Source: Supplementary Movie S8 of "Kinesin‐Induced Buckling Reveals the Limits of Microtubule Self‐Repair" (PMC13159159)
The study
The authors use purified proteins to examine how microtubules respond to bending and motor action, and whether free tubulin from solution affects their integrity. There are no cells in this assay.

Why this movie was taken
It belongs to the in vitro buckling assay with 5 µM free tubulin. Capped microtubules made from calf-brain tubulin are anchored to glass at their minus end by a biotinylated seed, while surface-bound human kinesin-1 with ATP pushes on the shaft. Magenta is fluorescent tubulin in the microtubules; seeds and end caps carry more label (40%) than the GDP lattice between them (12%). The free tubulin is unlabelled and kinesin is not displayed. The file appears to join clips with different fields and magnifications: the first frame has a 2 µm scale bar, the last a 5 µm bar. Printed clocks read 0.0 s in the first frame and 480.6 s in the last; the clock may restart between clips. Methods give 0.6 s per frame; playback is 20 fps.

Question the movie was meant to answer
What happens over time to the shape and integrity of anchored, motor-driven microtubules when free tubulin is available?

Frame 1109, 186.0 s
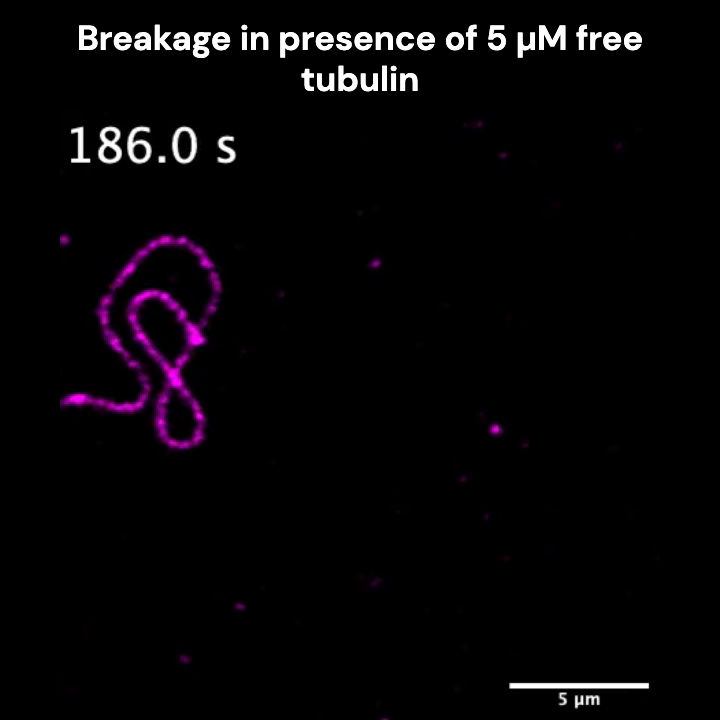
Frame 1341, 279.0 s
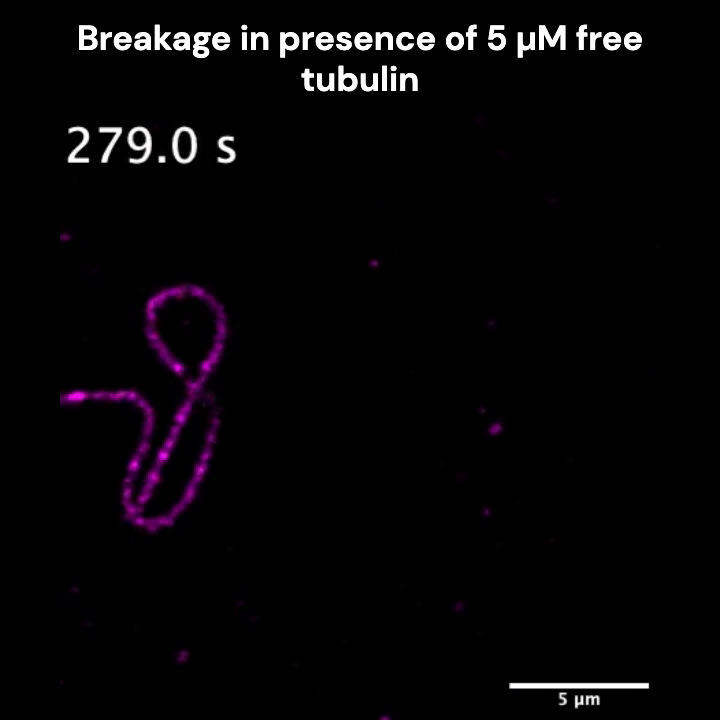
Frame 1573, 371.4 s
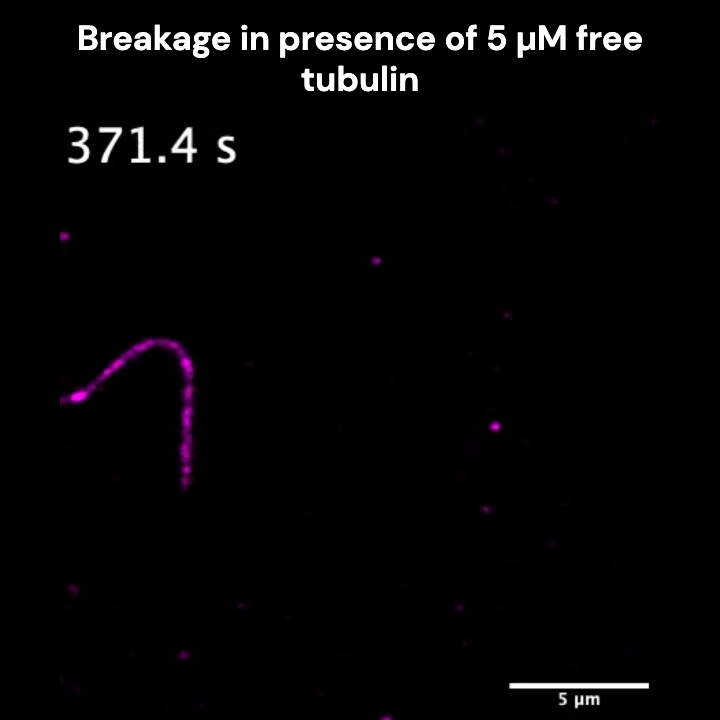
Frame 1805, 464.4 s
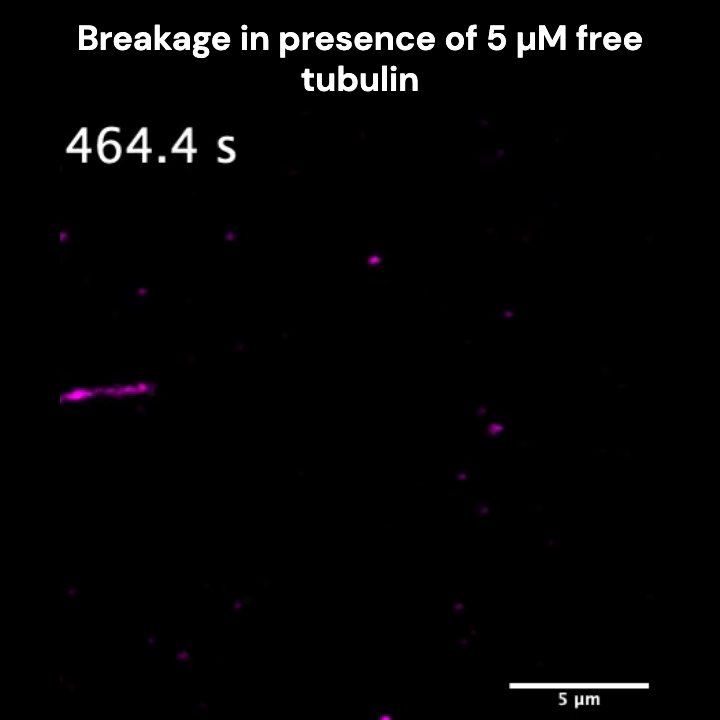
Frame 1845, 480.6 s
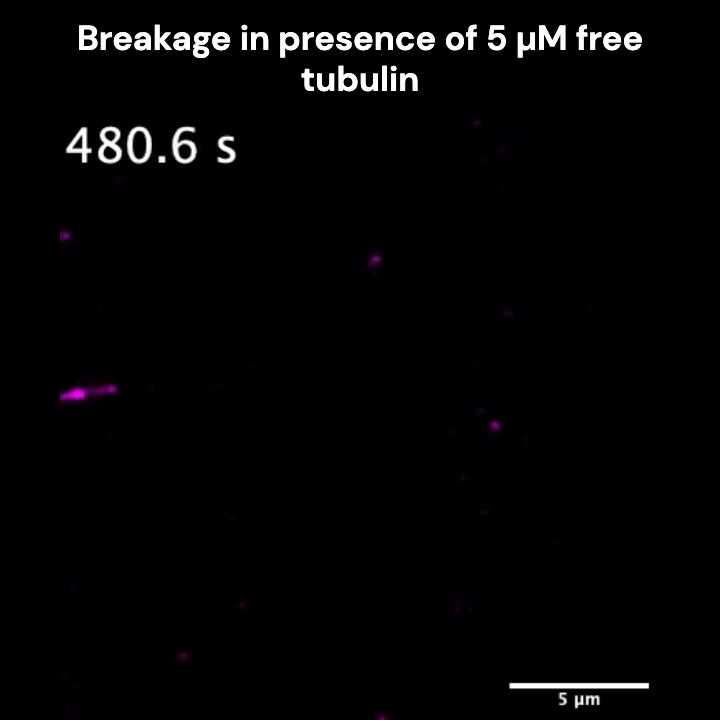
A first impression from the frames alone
Most of the broken lattice disappears and then returns within about 20 s. Seen: the two pieces trace about 14 µm each at 294.6 s. At 312.6 s only about 3 µm beside the seed and a separate arc of about 5-6 µm are visible. By 333.0 s roughly 22 µm is back in view. Lattice cannot regrow that fast, and unlabelled tubulin would not show. Inference: the break probably released stored bending, so long stretches sprang off the motors and out of focus and were later recaptured. Exact overlap of strands or a brief exit past the nearby field edge could also contribute. The other reading is that the piece gliding away at 333-354 s is a different microtubule that landed, which would undermine its assignment as the severed half and its apparent shortening from 14 to 10 µm.

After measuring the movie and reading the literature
Broken microtubule pieces briefly spring off the glass
In one recording, most of both pieces of a motor-broken microtubule vanishes from view for a few seconds and then returns with roughly its former brightness, most likely because the bent pieces came off the motors and were caught again lying side by side.

What could not be tested comes first: height was not measured, only every fourth file frame was available, and speckles were not matched. The event is seen; its cause is inferred.

The first reader was right that most of the lattice disappears and returns, in this one event. Traced length falls from 26.7 µm at 309.0 s to 9.4 µm at 312.6 s and is back to 21.2 µm at 315.6 s; summed fluorescence goes 956, 643, 306, 339, 868. So two thirds of the signal is missing for about 2-6 s, not 20, beginning about 15 s after the arrowed break. The return is approximate: display brightness fluctuates between frames and about 6% of the length does not come back by 333 s.

Four static spots keep or exceed their brightness during the gap, so the whole field did not lose focus; one very faint spot did read low. Overlap fails because the visible stubs have single-filament brightness. Regrowth fails because free tubulin is unlabelled and the return takes about 2 s.

The best account is release and recapture. Two bent pieces become two stubs fading inwards, then reappear along one new line. That line is about 1.7 times as bright as the single departing piece, forks into two ends, and separates by 336.6 s into pieces of about 12.5 and 12 µm. The departing piece is probably the severed half: its outer tip is nearly still before and after the gap. It jumps 1.6 µm at the release itself, which leaves about a 5% chance of a newcomer.

Local fade and return also occurs once in S7 and twice in the S13 lysate panel, 3 events in 2 of 3 other movies, with the filament continuous again afterwards. A break is therefore not needed. The paired return of severed halves was seen only here. Imaging was confocal, so missing lattice was either above the section or too fast to record. Methylcellulose may have favoured bundling, untested.

Figures 2, 3, 4 and 7 and the searched text and supplement do not report it; supplementary figure pages were not viewed. Pinned, curved microtubules detaching from kinesin and straightening is already described (PMC9719553). What remains is one event in which two halves return together, and a caution that a dim stretch in one plane is not by itself proof of a break.

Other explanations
(1) A different microtubule landed and later glided away: about 5%. The far piece's outer tip moves at most 0.31 µm per step from 296 to 310.8 s, jumps 1.6 µm at the release, moves at most 0.26 µm per step to 317.4 s, then is drawn along the bundle. The jump falls exactly where continuity is needed, so identity rests on a visible 5.9 µm arc of similar shape plus total fluorescence not exceeding its earlier level. Automatic tracking lost the tip at 325 s when it merged with the bundle; later continuity is by eye.
(2) Exact overlap at 312.6 s: under 2%. Stub brightness per µm (31-34) stays at the single-filament value while total signal falls to a third.
(3) Exit past the left edge: under 3%. The stubs end inside the field. Edge exit does explain the end of the departing piece's shortening (9.1 µm once it crosses x about 655); the earlier drop, 12.1 to 10.9 µm in about 15 s, is before the edge and may be real loss.
(4) Field-wide defocus: very unlikely. Only the S2 dip at frames 556-559 is a valid positive control (fixed spot 255 to 142/183 to 255); the S2 502-511 pixel reading failed (value 4 in a sharp frame) and is not used.
(5) Depolymerisation and regrowth: excluded by speed and by unlabelled free tubulin.
(6) Motion blur without much height change: not separable from lift-off; both mean loss of motor contact.
(7) Fluid flow pushing the freed pieces right: about 10% as a contributor, untested.

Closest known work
Nearest, PMC9719553 (opened; taxol microtubules pinned on kinesin-1): states that a pinned, highly curved microtubule 'will eventually detach from the motors and straighten' and then begin again (fishtailing). Same: pinning, bending, detachment, straightening. Left as new: two severed pieces going out of view together and returning side by side, n = 1.
PMC6510761 (opened; height of gliding microtubules by FLIC): mentions tips moving out of plane at low motor density. Different: no buckling release in the passages read.
PMC12056559 (opened; simulated pinned filaments): motors unbind under load; no lift-off found in the passages read.
PMC5175155 (opened; kinesin splits microtubules lengthwise): only the abstract passage was returned; here both pieces have similar single-filament brightness after separation.
PMC4657045 (abstract opening only): kinesin-bound microtubules buckling under compression.

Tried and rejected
Automatic dip search flagged main 249-261, 713-721, 1425-1429 and S7 59-71; it missed the S7 and S13 events, which were found by eye, so its silence on S2 is weak evidence. Main 713-721 is whole-field dimming; S7 59-71 is filament loss before a splice. S2 502-511 and 556-559 look like field-wide blur, but the fixed-spot check is valid only for the latter. S13 repeats identical frames, so its frame counts overstate sampling. A break-triggered recoil was rejected on timing. Most of the 14 to 10 µm shortening was rejected, as the pieces measure about 12 µm after separation and then cross the edge. Not run: speckle matching, full-rate frames, any height measurement.

